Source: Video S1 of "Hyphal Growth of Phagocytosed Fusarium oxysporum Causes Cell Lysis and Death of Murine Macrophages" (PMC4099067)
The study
F. oxysporum is a filamentous fungus that infects plants and, opportunistically, humans. The authors use live cell video microscopy to study how cells of the J774.1 mouse macrophage line and the fungus interact, following individual cells minute by minute.

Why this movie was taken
It is the overview of the basic assay. Wild-type strain 4287 microconidia were germinated for 8 h, stained with FITC (green, a label of the fungal cell surface applied before mixing) and added at a 3:1 ratio to macrophages in a glass-based dish. The macrophages are in medium containing LysoTracker Red (red), used as a phagosome stain. The fluorescence is overlaid on a grey transmitted-light-type image. Single panel, 37°C, DeltaVision Core microscope, one image per minute. The caption says 6 h; the printed clock runs from 0 to 327 min. No scale bar is visible in the first or last frame, and the pixel size is not given.

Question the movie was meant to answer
How do macrophages and fungal germlings behave when kept together for several hours, and what becomes of each?

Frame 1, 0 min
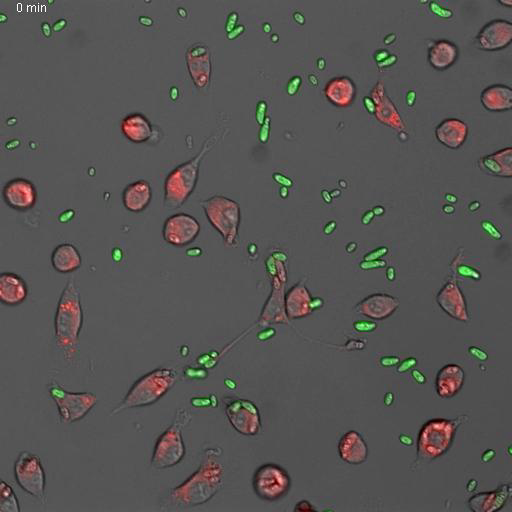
Two live cell populations meet here: J774.1 macrophages, which hunt and digest particles, and *F. oxysporum* germlings, which grow by adding wall at a polarised tip. From other work on fungi, macrophages recognise wall sugars such as β-glucan, wrap the cell in actin-driven membrane, then acidify the phagosome and fuse it with lysosomes. LysoTracker collects in any acidic compartment, so it reports lysosomes as well as mature phagosomes. FITC marks only wall present at staining, so later hyphal growth should be unlabelled. The experiment asks whether uptake and acidification contain the fungus before it outgrows its host.

At clock zero the encounter has already begun. Most germlings are still free, as short ovals or rods without long hyphae, but several macrophages hold labelled fungi against or apparently inside their bodies. One macrophage extends long, thin processes, one of them reaching a fungal cluster, and has labelled germlings at the end of a thick arm. Weakly labelled, conidium-shaped bodies in that arm may be ingested fungi whose FITC is dimmed by acid, though poor staining is possible. Macrophages without visible fungi also contain acidic compartments, so this is largely their resting lysosomal pool. They range from rounded to spread and elongated, and nearly all look intact.

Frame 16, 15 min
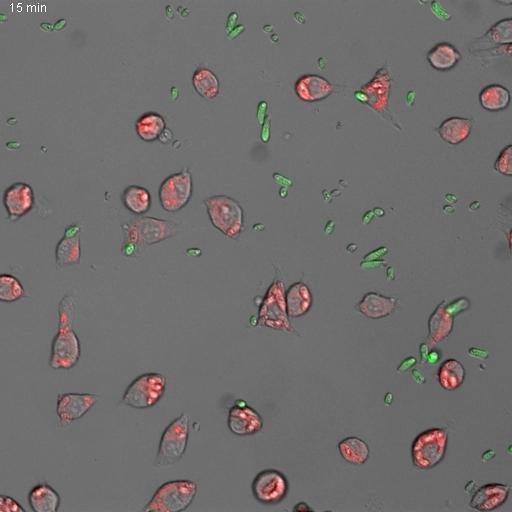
The macrophages are clearing nearby germlings quickly, by crawling to them or hauling them in. The macrophage with long processes retracts them within about 8 min, drawing in the fungal bodies at their ends, probably by actomyosin contraction, and becomes compact and packed with conidium-shaped, LysoTracker-positive compartments. At lower right, another macrophage contacts a germling at about 10 min, and its FITC is gone from the contact site about 2 min later. Two macrophages on the left have moved onto germlings, suggesting chemotaxis, though random encounter is possible.

FITC vanishes from germlings at several macrophages, some of it well before the whole field dims at about 12-15 min, when free germlings lose only about half of their signal. Since FITC is known to be quenched by acid, this strengthens the earlier reading of rapid phagosome acidification; it does not show killing. One macrophage at right still holds a tilted, FITC-bright germling by its end, so uptake looks incomplete, yet it reaches other germlings from its opposite side. Free germlings show no obvious elongation.

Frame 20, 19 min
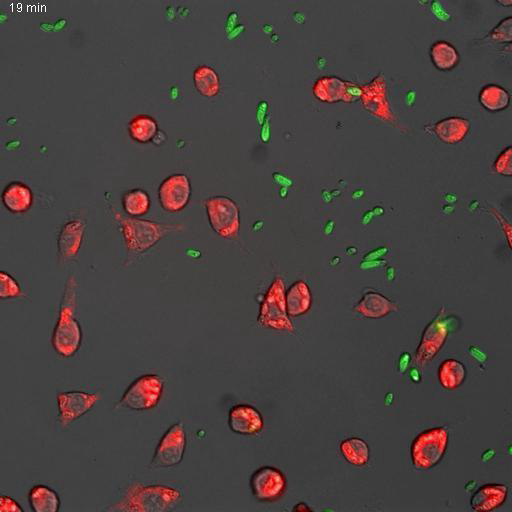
The macrophages are now finishing uptakes that had only reached contact at 15 min, and FITC fades within a minute or two of entry. The small macrophage at left draws the germling at its tip into its body by 16 min, and the label is gone by 17. Its spread neighbour loses its germling's signal by 18 min. Because free germlings stay bright, bleaching is unlikely; acid quenching in a sealed phagosome fits best, though it does not show killing.

The macrophage holding the tilted germling takes others in at its opposite end, where their FITC fades by 19 min, while the tilted one stays bright outside. Engulfment therefore probably proceeds independently at each site, and stalls on the larger target. Near the top, a second macrophage extends a process to a germling its neighbour already holds and pulls its body closer; the germling, still bright, now lies between them.

LysoTracker brightens even in macrophages without visible fungi as the background darkens, so this is probably an imaging change rather than general acidification.

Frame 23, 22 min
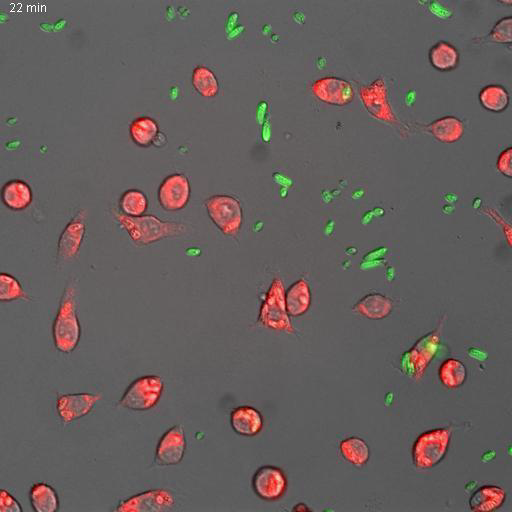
The macrophages have moved on from capture to phagosome maturation. The germling caught between two macrophages near the top goes to the left-hand cell: it is drawn inward by 21 min as the pair separates, and its owner becomes a smooth oval with the fungus near its edge. Its FITC is dimmer but still visible at 22 min, so this phagosome has probably sealed only recently and is not yet fully acidic.

In the small macrophage at left that fed at 16 min, and in its spread neighbour, conidium-shaped bodies now have LysoTracker-positive rims. This is direct support for acid quenching of FITC, since the acidic dye surrounds the cargo whose label vanished; the rim probably fills the thin space between wall and phagosome membrane. The spread cell also seems to take the small germling near its process between 21 and 22 min.

The macrophage with the tilted germling gathers two more at its opposite end; these stay FITC-bright, so internalisation is unconfirmed.

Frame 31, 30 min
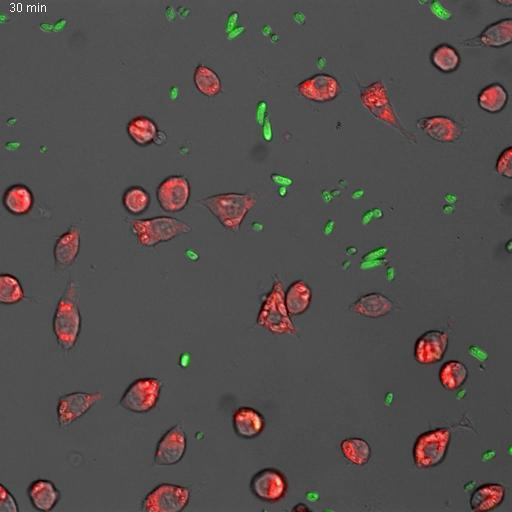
Engulfment that looked stalled now finishes. The macrophage holding the tilted germling shortens from a stretched cell into a compact, rounded one by about 26 min. FITC persists inside its outline through 27 min, nearly disappears by 29 and is gone at 30, leaving bright LysoTracker compartments. My earlier reading of a stall should therefore be a delay: large or multiple targets probably need more membrane and actomyosin work before the phagosome seals and acidifies. The upper macrophage that won the contested germling also loses its FITC signal, by about 25 min, and then shows rounded LysoTracker-rimmed compartments.

Capture continues by hauling. The upper-right macrophage draws a bright free germling toward its leading end from 25 min; the fungus is dim there at 29 and its label is gone at 30. At the right edge, another macrophage retracts its process and drags a germling with it.

Untouched germlings stay bright without clear elongation. A few newly visible ones probably drifted or settled in, since they appear abruptly.

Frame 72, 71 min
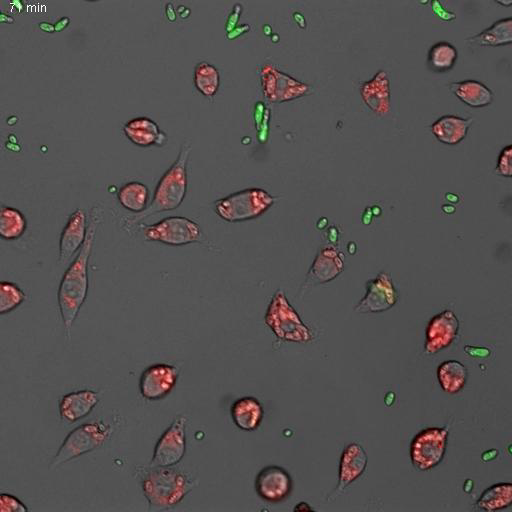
The macrophages are still winning, now by reaching for more distant prey, while free germlings begin to grow. One central macrophage extends a long process to a germling group between 44 and 57 min, retracts it by 64, and becomes a compact cell with LysoTracker-rimmed compartments at its end. At left, the spread macrophage contacts a germling at 57 min; the label is gone by 64 and bright compartments later fill that end.

The largest cluster takes longest. Its captor reaches it by about 50 min, still has a FITC-bright germling protruding at 64, and at 71 holds dimmed FITC overlapping LysoTracker, so acidification is probably under way. This supports size as a cause of delay.

Several free germlings now have pale tips beyond their labelled walls, notably in the upper pair, probably new wall laid down after staining. Growth outside therefore seems to have started, while phagosomal fungi show no obvious outgrowth and the macrophages remain intact.

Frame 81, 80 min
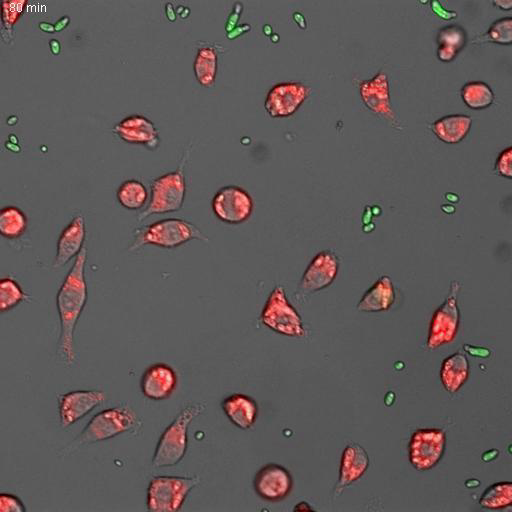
The macrophages now take even germling groups quickly. The upper macrophage touches the two long germlings that had lain just below it by 74 min, draws them in end-first, and loses their FITC by 80. The signal fades from the end inside the cell outward, as expected if a phagosome wraps progressively and acidifies. The central macrophage swallows the small germlings at its tip by 76 min, and LysoTracker-positive compartments then fill that end.

The captor of the largest cluster is slower: FITC still projects beyond it at 72-77 min and persists faintly at 80. I called acidification under way at 71, but sealing was probably incomplete. Since the long pair went in within about 6 min, size alone does not set the delay; number and orientation probably matter too.

One fed central macrophage rounds into a sphere with LysoTracker-positive compartments either side of a clear band, possibly mitotic rounding, though no division is visible. LysoTracker brightens abruptly in every macrophage at 80 min, which is more likely an imaging change than acidification.

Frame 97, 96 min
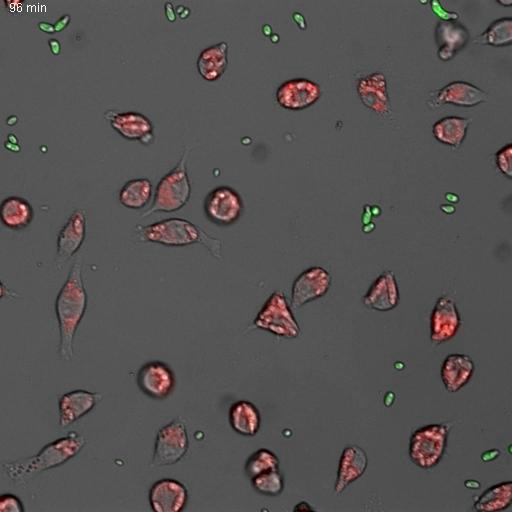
The macrophages now engulf germlings that have already begun to grow, and one macrophage divides. A second upper macrophage, lying to the left of the one that took the long pair, crawls to the germlings with pale tips by 83 min and gathers them in. Their FITC is almost gone by 88 min, while a pale tip still projects, so the fading of the old wall probably starts before the new growth is fully enclosed. By 96 min the cell is compact, with LysoTracker around conidium-shaped bodies. Early outgrowth therefore does not prevent uptake.

At right, the long germling is drawn across its captor's end by 83 min and loses its label by 88. The largest cluster also loses its FITC between 85 and 88 min, consistent with its delayed phagosome finally sealing and acidifying.

A rounded macrophage near the bottom cleaves into two still-adjoining daughters between about 87 and 90 min, both containing acidic compartments. The round central macrophage I flagged earlier has not divided, so its mitosis remains unproven. LysoTracker dims across the field, probably an imaging change.

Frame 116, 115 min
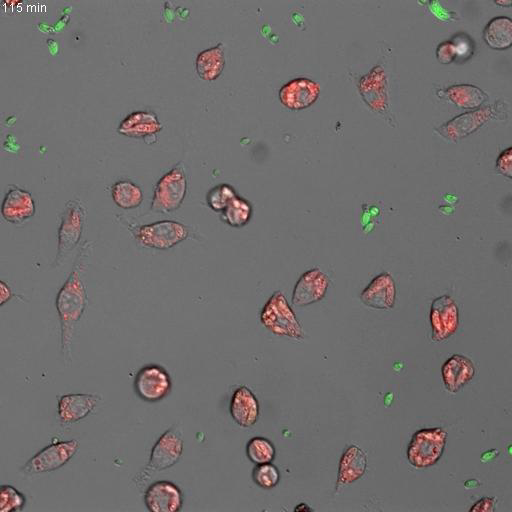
The macrophages keep proliferating while they digest their catch. The fed central macrophage I had left as unproven mitosis stays round until about 109 min, elongates by 112 and is cleaved into two touching daughters by 115, so its earlier rounding was indeed mitotic. Both daughters carry bright LysoTracker compartments, so acidic organelles are shared at cytokinesis, probably with some fungal cargo, though I cannot resolve individual fungi. A phagocytic load therefore does not block division. The daughters of the earlier division, near the bottom, become two distinct spheres but have not yet spread or crawled apart.

The upper-left macrophage is now pointed at both ends, with LysoTracker lining long parallel bodies inside it. Stiff fungal walls probably hold it in this shape, but intracellular growth is unproven.

Capture has paused: the free germlings stay in place, FITC-labelled and without clear elongation, probably because few remain within a macrophage's reach.

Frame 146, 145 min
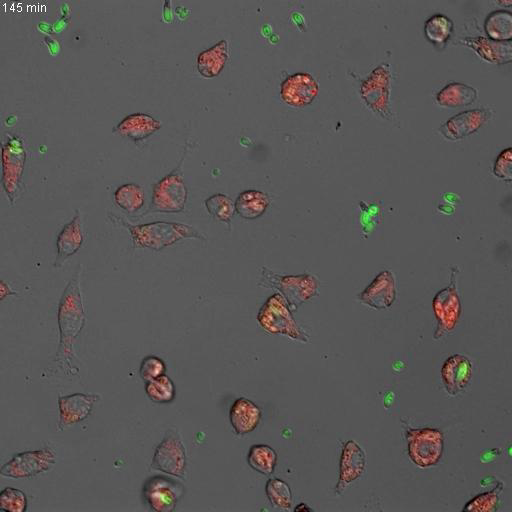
Some phagosomes now appear to lose their acidity. In the macrophage at right that had long since consumed its germlings, a rod regains FITC at 134-135 min and stays bright, although no neighbouring free germling went missing. Free germlings brighten at the same moment, an imaging change, but most phagosomal fungi stay dark, so the rod's return is real. Unquenching means the fungal wall survived and its surroundings became less acidic, probably through phagosome leakage, perhaps caused by fungal growth. My picture of stable containment therefore weakens.

Failure does not stop the cell cycle. A round bottom macrophage regains FITC at about 125 min and cleaves from about 128, with the bright fungus on one side. The round lower-left macrophage also cleaves from about 128 min, but its lobes are still joined at 145 and LysoTracker-lined rods cross it. In macrophages holding *C. albicans*, hyphae spanning both daughters block separation (PMC3430961), so this division may be failing. The earlier daughters loosen their contact.

Capture also resumes. An upper-right macrophage, two-lobed until its lobes merge at about 122 min, reaches the large cluster at the top by 130 and rounds up around it; FITC then swings from minute to minute in this tall cell, so acidification is unclear. At left, a macrophage reaches another group by 144. Uncaptured germlings slowly extend unlabelled tips.

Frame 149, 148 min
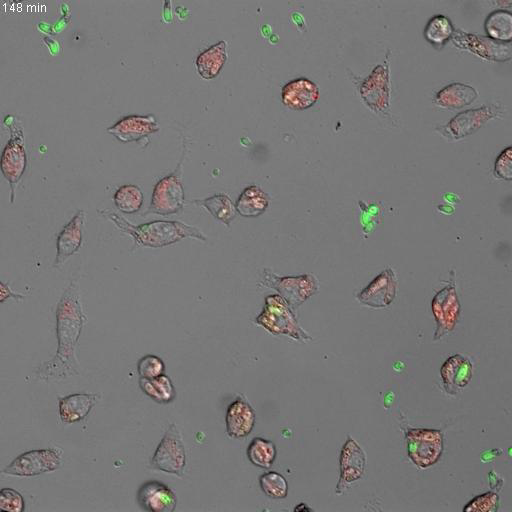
Loss of acidity is now caught happening in a single phagosome. In the square lower-right macrophage, FITC is absent at 145 min, faint on one side at 146 and bright at 147-148, with no germling beside the cell beforehand. This supports unquenching over the missed capture I allowed earlier. A change within one to two minutes suggests sudden proton leakage through a damaged phagosome membrane, probably strained or pierced by the fungus, though phagosome fusion or a failing proton pump could also do it. The macrophage keeps its outline and its other LysoTracker compartments, so the failure looks local and not immediately lethal. FITC also strengthens more gradually in the crowded central macrophage. LysoTracker dims across the field as the background brightens, probably an imaging change, so I rely on the localised FITC.

Other phagosomes still work: the left macrophage quenches its captured germlings by about 147 min and already extends to the next one above.

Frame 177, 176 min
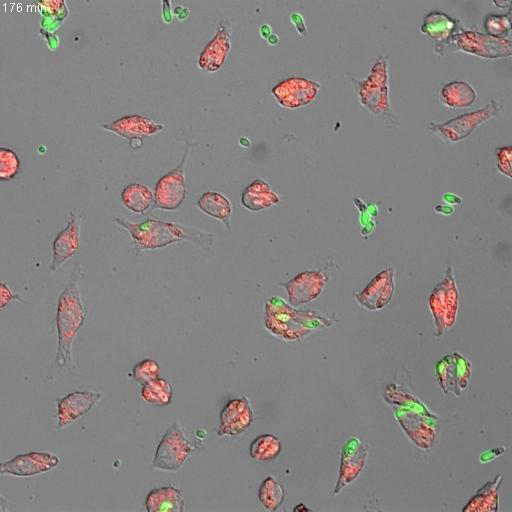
Loss of phagosome acidity is spreading, yet single macrophages can lose it in one phagosome while acidifying another. The square lower-right macrophage, whose phagosome failed at 147 min, reaches a germling at about 160 min and draws it to its leading edge, where its FITC is almost gone by 163-164. It touches a second germling by about 173 and quenches that by 176. Meanwhile a bright band appears across its body from 165 min, continuous with the phagosome that had already failed and too late to be the dimmed catch. Fungi taken up long before are therefore losing acidity, while new phagosomes still seal and acidify.

The crowded central macrophage goes from one FITC-bright site to three between 162 and 165 min without a visible capture, so individual phagosomes appear to fail separately. In the right macrophage a second rod brightens at 174 min, and two unlabelled tips project from its lower side: fungus growing inside a host that still holds LysoTracker. The small lower macrophage regains FITC at 173 min. Growth straining the membrane is the likely cause; in *C. albicans*, hyphal expansion ruptures phagosomes and raises their pH (PMC6134096).

The far-left macrophage engulfs its next germling by 153 min and quenches it. Another macrophage reaches the top-left cluster by about 171 min. The field-wide LysoTracker rise from about 172 min is probably an imaging change.

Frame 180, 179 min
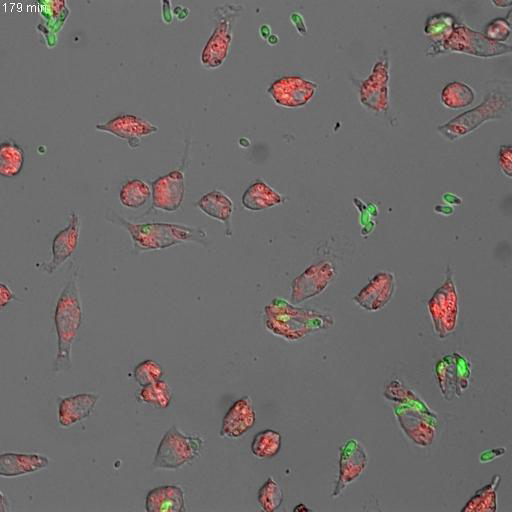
Phagocytosis and rapid acidification still work in this population, even while other phagosomes stay non-acidic. The pale, spread macrophage near the bottom touches a small germling with its short process by 177 min and pulls it against its body by 178 while FITC is still clear. By 179 the germling lies at the cell's edge with little FITC left, whereas free germlings dim only by about a third as the whole image darkens. That fits a sealed, working phagosome pumping in protons within a minute or so.

The FITC-bright fungi in the crowded central macrophage and in the two lower-right macrophages persist, so the defect appears to belong to individual phagosomes rather than to a general loss of acidifying capacity. In the right macrophage it is becoming a defect of the whole cell: two parallel unlabelled tips extend beyond its body while its LysoTracker fades faster than its neighbour's. New wall growing outward from inside the host is the simplest reading, although I cannot tell whether the membrane is pierced or stretched over the tips.

Two macrophages, at the top and near the centre, push out thin, ruffled membrane, probably actin-driven, with no germling at that edge.

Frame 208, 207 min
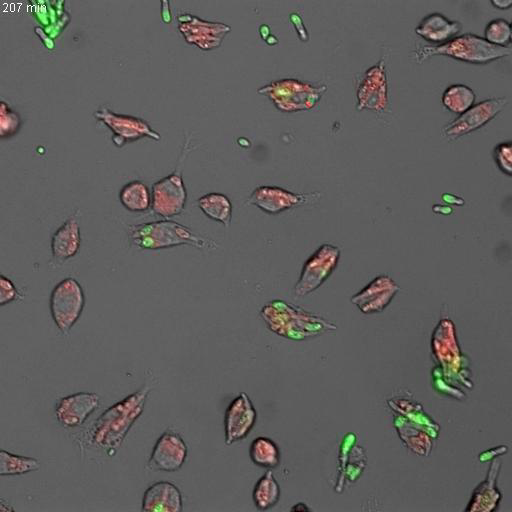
The balance tips: two macrophages die while neighbours still hunt. The right macrophage, whose rod regained FITC at 135 min, goes first. Its LysoTracker almost vanishes by about 185 min while the square neighbour keeps its own, and a pale membrane balloon surrounds it from about 183, leaving two FITC-bright fungi with long unlabelled tips. The tips projected before the acidity was lost, so fungal growth is the likely cause. In the lower-centre macrophage LysoTracker fades over the next 10-20 min, a second fungus regains FITC by 196, and a balloon appears at about 198; by 207 a shrunken grey body lies beside a long rod.

Other hosts may follow. The upper-centre macrophage regains FITC from 184 min without a capture, and by 207 unlabelled rods project from both ends while it still holds LysoTracker. Another rod lengthens out of the bottom-right macrophage. Outgrowth can thus precede collapse.

The ruffling central macrophage crawls to the tipped cluster by 188 min and quenches most FITC by 193; that ruffle was a leading edge. A LysoTracker-rich macrophage reaches the dead cell's fungi by 188-190, but the tips still project at 207.

The lower-left lobes re-merge into one spread cell by about 188 min, nearly an hour after cleavage began. This is failed cytokinesis, as seen with *C. albicans* hyphae (PMC3430961).

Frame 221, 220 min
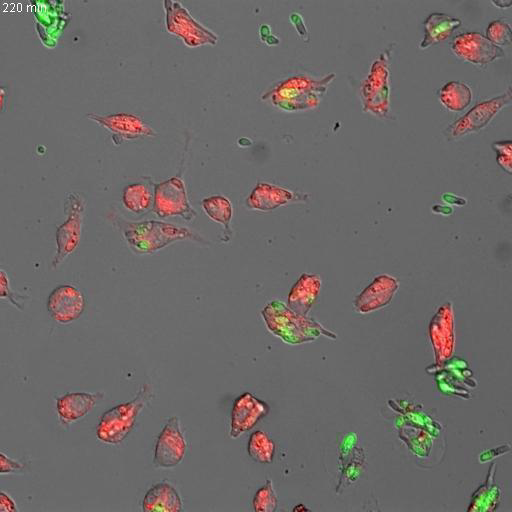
A third macrophage now dies, probably by lysis: the square lower-right cell, whose phagosome failed at 147 min. Between 211 and 214 min it loses most LysoTracker while FITC spreads to fungi across its lower half. By 216-220 min a pale membrane balloon surrounds the remains, as expected if a ruptured or leaky plasma membrane lets water in. Its acidity vanishes while LysoTracker rises field-wide, so imaging cannot explain it. The grey body from 207 min also stays unstained, supporting death.

Fungal growth is the likely cause. Unlabelled rods project from the upper-centre and crowded central macrophages while both still hold LysoTracker, so hyphae extend from living hosts before acidity collapses. Whether they pierce the membrane or push it out cannot be seen. In the bottom-right macrophage, which has carried a projecting rod for some time, FITC returns from about 209 min, again after outgrowth. The right-hand macrophage draws back from its dead neighbour's fungi to a narrow contact, so re-engulfment has failed so far.

Others still function: the top macrophage takes in its neighbouring germlings, whose FITC is gone by about 216 min. The upper central macrophage crawls against the crowded one, without visible cargo transfer.

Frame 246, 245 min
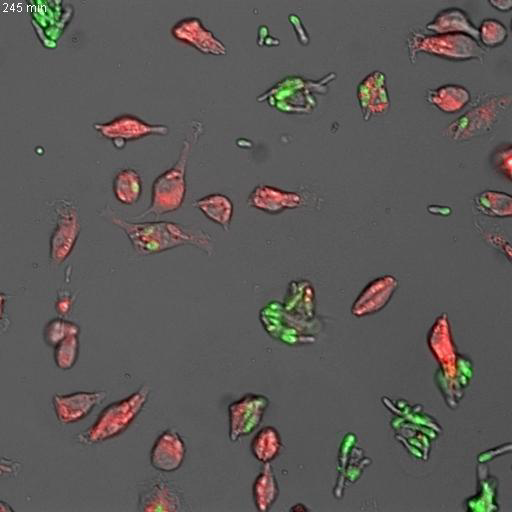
The fungus now outlasts hosts that had contained it, and up to three more macrophages collapse. The upper-centre cell goes first: by 228-232 min its LysoTracker fades as FITC brightens, and by 245 min only branching rods with unlabelled ends stand where the cell was. The crowded central macrophage loses most acidity by about 233 min and the neighbour pressed against it by about 242, leaving FITC-bright rods among pale remnants. In the first two, unlabelled rods had already projected for about 20 min while LysoTracker persisted, so growth inside the host comes before its collapse. A focus change at about 234 min sharpens the outlines, but these rods were visible before it. Piercing remains inferred.

Other phagosomes fail in living hosts: FITC returns in the lower-centre macrophage (faintly at 224 min, strongly by 237), and in the upper-right and round left cells.

Hunting continues. At right, a macrophage re-engages the fungi left by its dead neighbour, LysoTracker now overlapping FITC, and another takes one of the free pair, unlabelled extension included, at 242-246 min. The round lower-left macrophage cleaves by 232 min but shows three lobes at 245, so its division may be abnormal.

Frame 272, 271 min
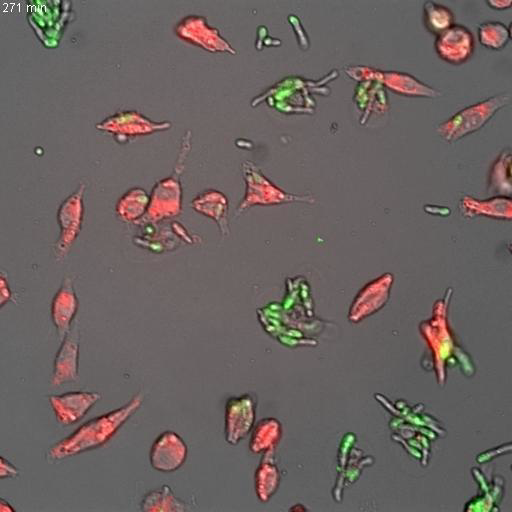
Fungus-laden macrophages keep collapsing while survivors turn to what is left behind. The spread left-centre cell with two FITC-bright sites shrinks by 254 min, and a pale membrane balloon surrounds it by 258, as in the earlier lysis; FITC-bright rods and one small LysoTracker-lined rod remain. The upper-right cell follows, losing most acidity from about 254 to 262 min as a similar balloon appears around rods that already projected before it. In both, FITC had returned well before collapse, which supports phagosome failure as an early step, though I see no piercing.

A neighbour crawls to the upper-right remains and lies across them by 271 min, probably attempting to re-engulf fungus or debris. At the right edge, the captor of the free germling loses its FITC by about 248 min, confirming functional acidification, and reaches toward the remaining one. Lower down, the fungi freed by the lysed right macrophage are only partly enclosed by their new captor.

FITC newly returns in the upper-left macrophage by 262-267 min. This cell had drawn out from about 35 to 70 pixels, tip to tip, since about 85 min while staying LysoTracker-rich, so its fungi probably grew inside acidic phagosomes before these failed. The three-lobed cell resolves into two spreading daughters, so I withdraw my suspicion of abnormal division.

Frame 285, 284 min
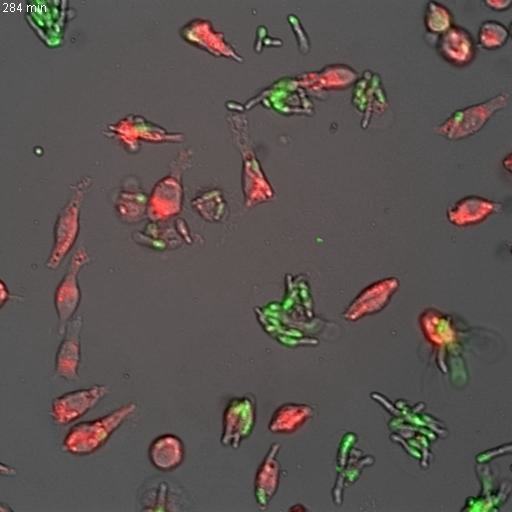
Phagosome failure and host collapse now run alongside one last clean capture. The right-edge macrophage touches the remaining free germling by 275 min, has it at its leading end at 278, and quenches its FITC by 280 before compacting, so uptake and acidification still take only about five minutes.

Elsewhere hosts fail. The bottom macrophage loses most LysoTracker inside a pale membrane balloon with a rod protruding, and the small central cell shrinks around exposed rods. The macrophage that had taken hold of its dead neighbour's fungi at lower right rounds up from about 280 min, with rods projecting and a balloon forming. It keeps bright LysoTracker on one side, so lysis is probably starting but incomplete. Fungus released by one dead host may thus harm the next cell that engulfs it. The round left cell also fades. FITC newly returns in the top, lower-left and lower-central macrophages, probably the next failures; in the lower-central cell a pale rod already projects from the opposite end.

The upper-right macrophage crawls off its neighbour's remains onto the upper-centre rods, so re-engulfment there failed. The triangular central macrophage extends to a small germling and displaces it without visibly engulfing it.

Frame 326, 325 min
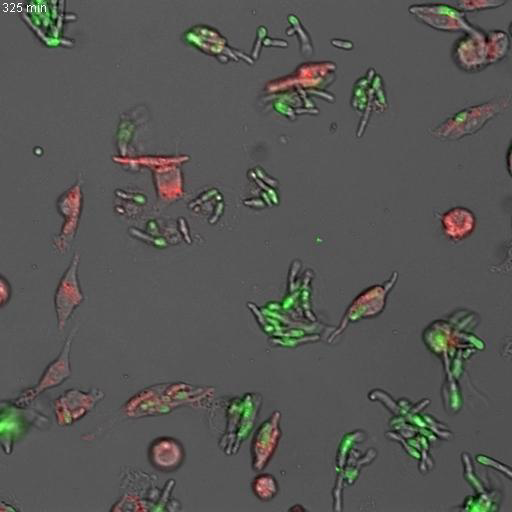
Fungus is now handed from macrophage to macrophage, while further hosts collapse. One transfer is between living cells. A lower-central macrophage, FITC-bright again since 280 min, has a pale rod projecting from its far end; its neighbour grasps this rod at about 293 min, draws it in, and by 308-318 has pulled the bright part out of the first cell and into itself. The donor stays round, intact and LysoTracker-positive.

The oval left-centre macrophage reaches a long rod of its failing upper-left neighbour by 291 min. By 314-325 min LysoTracker lines the rod and its FITC, bright until 311, is gone, although a FITC-bright piece at its far end stays uncovered. Macrophages can thus re-acidify fungus longer than their own body. In *C. albicans*, open tubular phagosomes do not concentrate such a dye (PMC5897098), so the lined stretch is probably sealed off. The upper-right macrophage similarly lines one upper-centre rod.

Losses continue. The triangular central macrophage loses its LysoTracker between 298 and 304 min, leaving bare rods by 318. The top, upper-left and lower-centre hosts follow, and the lower-right captor by 325. The elongated central-right macrophage sprouts a pale, stiff extension, probably a hypha, from one pole from about 290 min and from the other by 322; FITC returns only at about 320-322, so outgrowth seems to precede phagosome failure. Piercing remains unseen.

